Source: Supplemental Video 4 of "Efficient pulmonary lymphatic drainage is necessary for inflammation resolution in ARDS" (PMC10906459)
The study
The authors use mouse models of sepsis-induced acute respiratory distress syndrome, made by injecting LPS or by cecal ligation and puncture, and use tracers and live imaging to study lymphatic vessels and fluid drainage in the lung.

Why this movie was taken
It is part of checking the lung tracer method, and is the septic counterpart of a movie from a normal mouse. Prox1-CreERT2;Rosa26-tdTomato mice have lymphatic vessels labelled by tdTomato (red). Indocyanine green (ICG, 1 mg/mL, shown green) was poured into the lung through the trachea; 30 min later the chest was opened under ventilation and the lung imaged live with a multiphoton microscope. Single panel, labelled "LPS"; the study's standard LPS dose is 10 mg/kg, intraperitoneal, but dose and time after LPS are not given for this movie. A red arrow marks "lymphatic vessels" and a green arrow marks "ICG". Blood vessels are not described as labelled. No clock or scale bar is visible; frame interval is not stated.

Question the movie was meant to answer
In the lung of a septic mouse, where is the ICG relative to the red-labelled vessels, and does its distribution change over time?

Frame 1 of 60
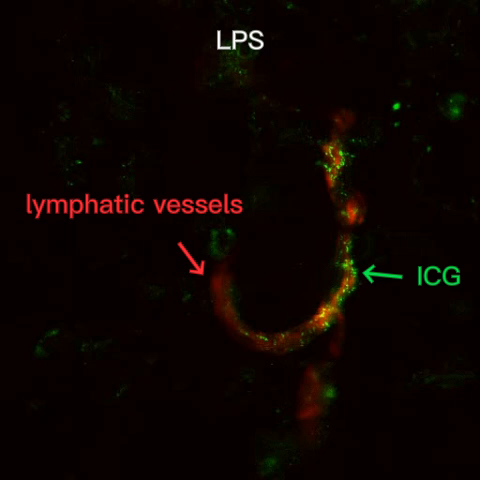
Lymphatic vessels drain the lung's interstitium. Fluid and protein that leak from capillaries, or cross from the airspaces, enter through gaps between lymphatic endothelial cells and are carried toward the draining lymph nodes. Lung collecting lymphatics typically lack smooth muscle, so breathing movements are thought to drive much of the flow (PMC11837973). Prox1, the transcription factor that maintains lymphatic identity, drives the Cre that switched on tdTomato in these endothelial cells. ICG, which binds albumin readily, was delivered to the airspaces, so any dye in a lymphatic must first have crossed the alveolar or airway epithelium and the interstitium. LPS inflammation typically loosens lung barriers and adds fluid, and the movie tests where ICG sits under that load and whether it moves.

About 30 minutes or more after delivery, ICG is already concentrated along a curved lymphatic, which probably skirts an unlabelled airway or vein, the usual partners of mouse lung lymphatics (PMC3568125). The dye is granular and uneven: dense along one arm and part of the bend, sparse at the opposite end. Some grains overlap tdTomato, while others lie at or just outside the vessel edge, so dye in the lumen, in the wall or in adjacent cells cannot yet be separated. Surrounding lung holds scattered, mostly weaker patches, perhaps residual dye or phagocytes. One compact deposit is as bright as the vessel's grains, and together the patches hold over a third of the signal in the ICG channel, some of which may be tissue autofluorescence. One frame cannot show flow.

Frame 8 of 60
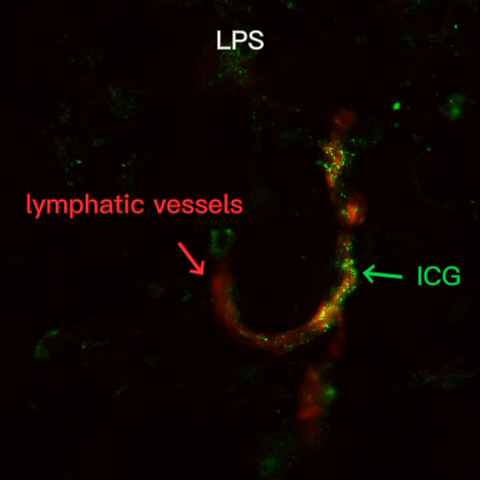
The lymphatic holds most of its ICG in place, although the bend already changes a little. These frames contain only two separate images, the second starting at frame 7, so the comparison is between two moments. The grains in the upper segment and along the outer edge of the dye-rich arm keep nearly the same pattern, and the sparse arm does not visibly fill. Where the bend meets the dye-rich arm, grains draw into a more solid, elongated patch, while the deposit on the bend's floor dims to a couple of grains. tdTomato dims in the bend too, by about a sixth, so part of this change probably comes from a slightly different section or position of the vessel rather than from dye leaving.

Grains drifting freely in moving lymph should change position relative to the tdTomato-labelled wall, so the fixed ones are probably held: bound to the wall or matrix, taken up by endothelial cells or adjacent macrophages, or lying in stagnant lymph. Dissolved, evenly spread ICG could still pass without a visible front, so fixed grains do not prove that drainage has stopped. The sparse arm also keeps its width, giving no sign of active pumping, though two moments could easily miss it. With the frame interval unknown, slow transport remains possible, and this stability cannot by itself be attributed to LPS.

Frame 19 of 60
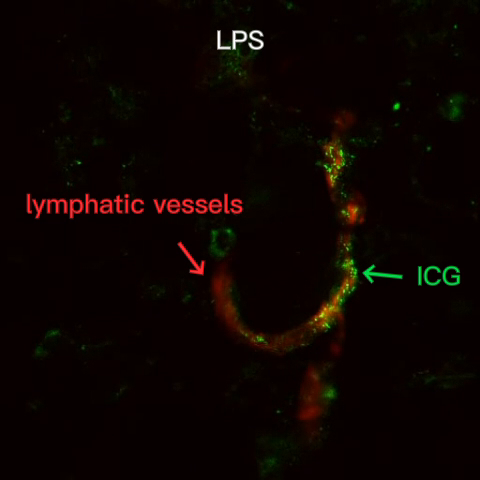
The lymphatic still retains most of its ICG, but the grains in the bend rearrange locally over two further images, starting at frames 13 and 19. A small deposit on the bend's floor grows from a couple of faint grains into a brighter streak, then a compact cluster, all at nearly the same place along the vessel. Meanwhile the bright, elongated patch where the bend meets the dye-rich arm breaks into separate grains. The grains along the outer edge of that arm barely move.

The vessel itself offers a clue to the cause: tdTomato brightens on the bend's floor as the streak appears, even in stretches with almost no dye. Endothelial label cannot be carried by lymph, so a slight change in focus or position of this part of the vessel as the ventilated lung moves probably accounts for at least part of the change. Looser aggregates shifting in slow or oscillating lymph, or dye within motile cells, remain possible, while the fixed grains are probably bound to the wall or inside cells. No grain can be followed downstream and the sparse arm does not fill, so this is not evidence of directed drainage.

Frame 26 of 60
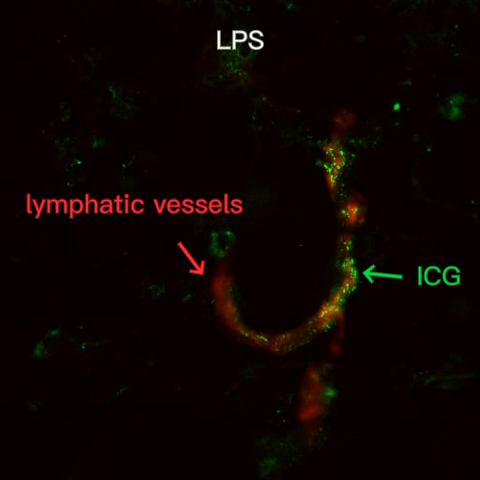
The lymphatic keeps its ICG, and the rearrangement in the bend now looks reversible rather than like dye building up or moving on. The compact cluster on the bend's floor has drawn out into a thin streak along the vessel's long axis, and the separate grains where the bend meets the dye-rich arm have partly merged into an elongated patch. The floor pattern again resembles its form before the cluster, so I would no longer read the cluster's growth as local accumulation.

Lymph shifting back and forth with ventilation could do this. However, tdTomato also fades by about a tenth where the bend meets the dye-rich arm and in the upper segment, while it brightens slightly in the sparse arm. Because that label marks the endothelium itself, its opposite change in different segments favours a slight tilt or depth shift of the lung through the optical section. In nearby lung, a two-lobed ICG deposit keeps its form, which gives no sign of motile phagocytes there.

Grains along the outer edge of the arm still hold their places, as expected for wall-bound or cell-held dye, and the sparse arm does not fill. Net drainage remains undemonstrated.

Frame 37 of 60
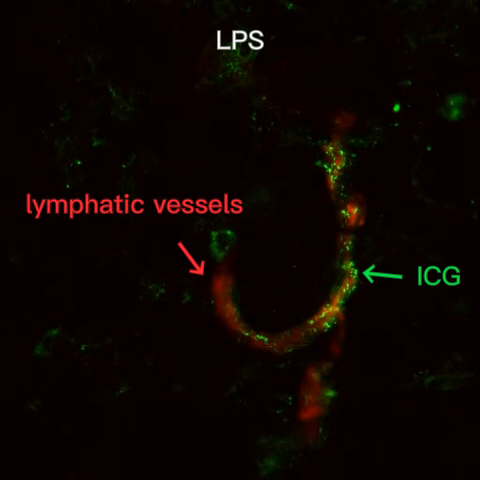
The lymphatic still keeps its ICG in the same stretches, and the dye where the bend meets the dye-rich arm has separated again. The elongated patch there gives way to distinct grains, some along the inner edge and some along the outer edge, with tdTomato more exposed between them. The streak on the bend's floor brightens but does not travel.

The lung is also shifting steadily relative to the optical section. tdTomato gains about a tenth in both the sparse arm and the neighbouring lymphatic segment, and loses about a tenth in the upper segment. Bleaching could dim the label but not brighten it elsewhere, and lymph cannot carry it. ICG in the surrounding lung also becomes about a tenth brighter, which could be the same shift or dye spreading in the tissue. The sparse arm's own ICG rises roughly in step with its tdTomato, so that gain does not show filling.

Grains lining both edges would fit ICG held in or against the wall, or in cells hugging it, better than dye evenly filling the lumen, although a grazing section could look similar. Beside the sparse arm, the ring-like deposit with a dark centre persists. It is at least as wide as the lymphatic, so dye lining a small airspace or vessel seems likelier than a single phagocyte with dye around its nucleus. There is still no visible net transport.

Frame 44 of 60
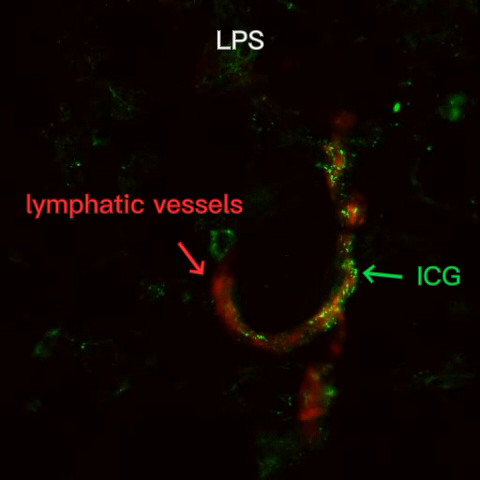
The lymphatic still holds its ICG in the same stretches, with no sign of dye moving on; one new image, at frame 43, separates these moments. Where the bend meets the dye-rich arm, grains along the inner edge draw together again into a more continuous streak, while those along the arm's outer edge and in the upper segment keep their places. The streak on the bend's floor stays put, and the sparse arm does not fill. A bright deposit well outside the vessel goes from round to elongated, and tdTomato continues to strengthen in the sparse arm and weaken in the upper segment. These changes again fit tissue shifting slightly through the optical section better than lymph flow.

Dye that keeps its position through these small shifts is probably anchored to the wall or held in cells along it. Any flow of dissolved dye would be hard to see against it. Opening the chest alters the pleural pressure swings that normally help lymph flow, but it need not stop it. In other mechanically ventilated mice, ventilation drove lung lymph flow, and a day after LPS was given into the lungs flow continued even when the ventilator was paused (PMC11837973). Retained grains therefore cannot be read as absent flow, or as an effect of LPS.

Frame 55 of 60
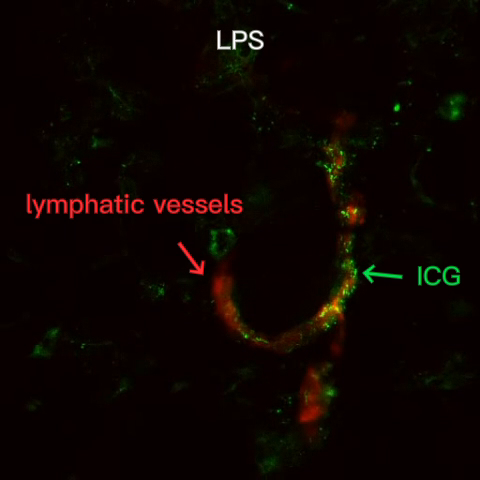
The lymphatic still holds ICG along the same stretches, with no front of dye advancing. The streak on the bend's floor is brightest partway through this interval, then thins, while a grain slightly nearer the sparse arm brightens. That grain has lain at nearly the same spot since the first frame, so it is not dye newly creeping along the vessel, and the bend's floor now partly resembles its compact form at frame 19. Where the bend meets the dye-rich arm, the inner-edge grains draw into a tighter patch overlapping tdTomato.

The tdTomato pattern also changes. In the neighbouring lymphatic segment a bright band strengthens and broadens, the sparse arm brightens by about a tenth, and the upper segment fades by almost a fifth. Because this label stays inside endothelial cells, lymph flow could not redistribute it, so a different depth or tilt of the lung in the optical section is the likelier cause. The elongated deposit outside the vessel also becomes rounder again, and a faint arc in nearby lung becomes clearer.

ICG therefore remains densest along the lymphatic, probably in or along its wall. Nearly half of the ICG signal now lies in the surrounding lung, compared with over a third at the start. The shift in section may explain this, but real spread of dye in the tissue cannot be excluded, and whether dissolved dye is draining past the grains remains unresolved.

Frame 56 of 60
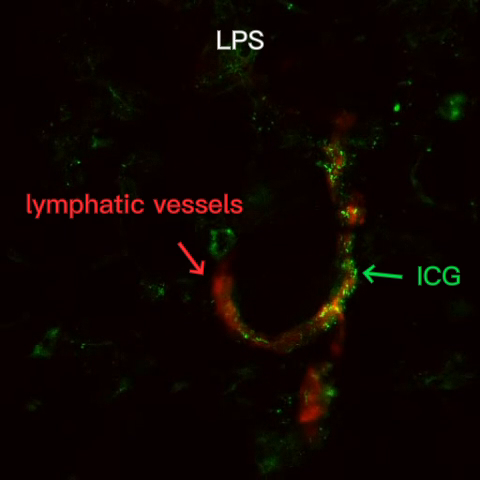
The lymphatic shows nothing new here, because frame 56 repeats the image already shown at frame 55. ICG grains in the upper segment, along the outer edge of the dye-rich arm and in the patch overlapping tdTomato at the bend appear unmoved, but so must everything else, including the loose-looking grains and the deposits in nearby lung.

This stillness therefore says nothing about how fast lymph is moving, or about whether the grains are held. The evidence for retained dye comes from comparing separate images, in which grains along the arm's outer edge keep their places while the lung shifts through the optical section. In other LPS-inflamed mouse lungs, cells in lymph moved at 25-500 µm/s (PMC11837973). Flow that fast could carry dissolved dye or single particles right past between two widely spaced images.

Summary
Lung lymphatics take up interstitial fluid and protein through gaps between endothelial cells and carry them toward lymph nodes. In mouse lung, breathing is thought to supply much of the drive. ICG given into the airspaces must cross epithelium and interstitium to enter them.

The 60 frames hold only ten separate images, each shown for six frames. At frame 1, at least 30 minutes after delivery, granular ICG already lies along the tdTomato-labelled lymphatic, dense in the upper segment, one arm and part of the bend, but sparse in the opposite arm. From frame 7 to 55, grains in the bend merge, separate and change brightness, while those along the dye-rich arm's outer edge largely hold their places. Over the same images tdTomato strengthens by about half in the sparse arm and a neighbouring segment, and falls by almost half in the upper segment. Lymph cannot move this endothelial label, so the lung probably tilts or shifts in depth through the optical section. Frame 56 repeats 55. I saw no clear pumping or advancing dye front. The retained grains are probably held in or along the wall.

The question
The movie answers partly. Location is fairly clear: throughout (frames 1, 19, 37, 44, 55), the densest ICG overlaps or borders the tdTomato-labelled lymphatic, with scattered deposits elsewhere in the lung. Whether it lies in the lumen, wall or adjacent cells is unresolved.

The distribution along the vessel keeps its main pattern, but the overall balance changes. ICG in the surrounding lung brightens by roughly a third to three quarters, depending on the region, so the lymphatic's share of the signal falls from about 57% to 48%. The sparse arm's ICG also rises by about half, in step with its tdTomato. A shift of the section could explain both, although real spread of dye in the tissue cannot be excluded. Ten images with no interval cannot show fast flow, and slow transport or flow of dissolved dye remains possible. The normal-mouse counterpart also shows granular ICG along a lymphatic and uneven tdTomato changes. With one vessel in each, neither drainage rate nor an LPS effect can be judged.

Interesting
1. ICG loads the lymphatic unevenly: one arm stays much sparser, and a thin branch beside the dye-rich bend shows almost none. This could reflect local entry sites, valves or stagnant lymph, or partly the section depth, since the sparse arm's dye brightens together with its tdTomato. The pattern is clear; its cause is uncertain. Volume imaging with junction and valve staining, plus a second tracer given later, would test this.

2. ICG grains persist along the vessel edges, suggesting binding to the wall or uptake by endothelial cells or adjacent macrophages. In cultured sarcoma cells, ICG is taken up by endocytosis and lies with lysosomes within 30 minutes (PMC12531117), so uptake is plausible by the time of imaging. I am moderately confident that the grains are retained, but unsure where. High-resolution sections with LYVE1, CD206 and lysosome markers would locate them; photobleaching and recovery would test whether dye is replaced.

3. A ring-like ICG deposit with a dark centre persists and brightens beside the sparse arm. It is at least as wide as the lymphatic, so dye lining a small airspace or vessel seems likelier than a single phagocyte with dye around its nucleus, but without a scale I cannot be sure. Nuclear and macrophage labels and a depth stack would distinguish them; comparing control and LPS lungs would show whether inflammation matters.

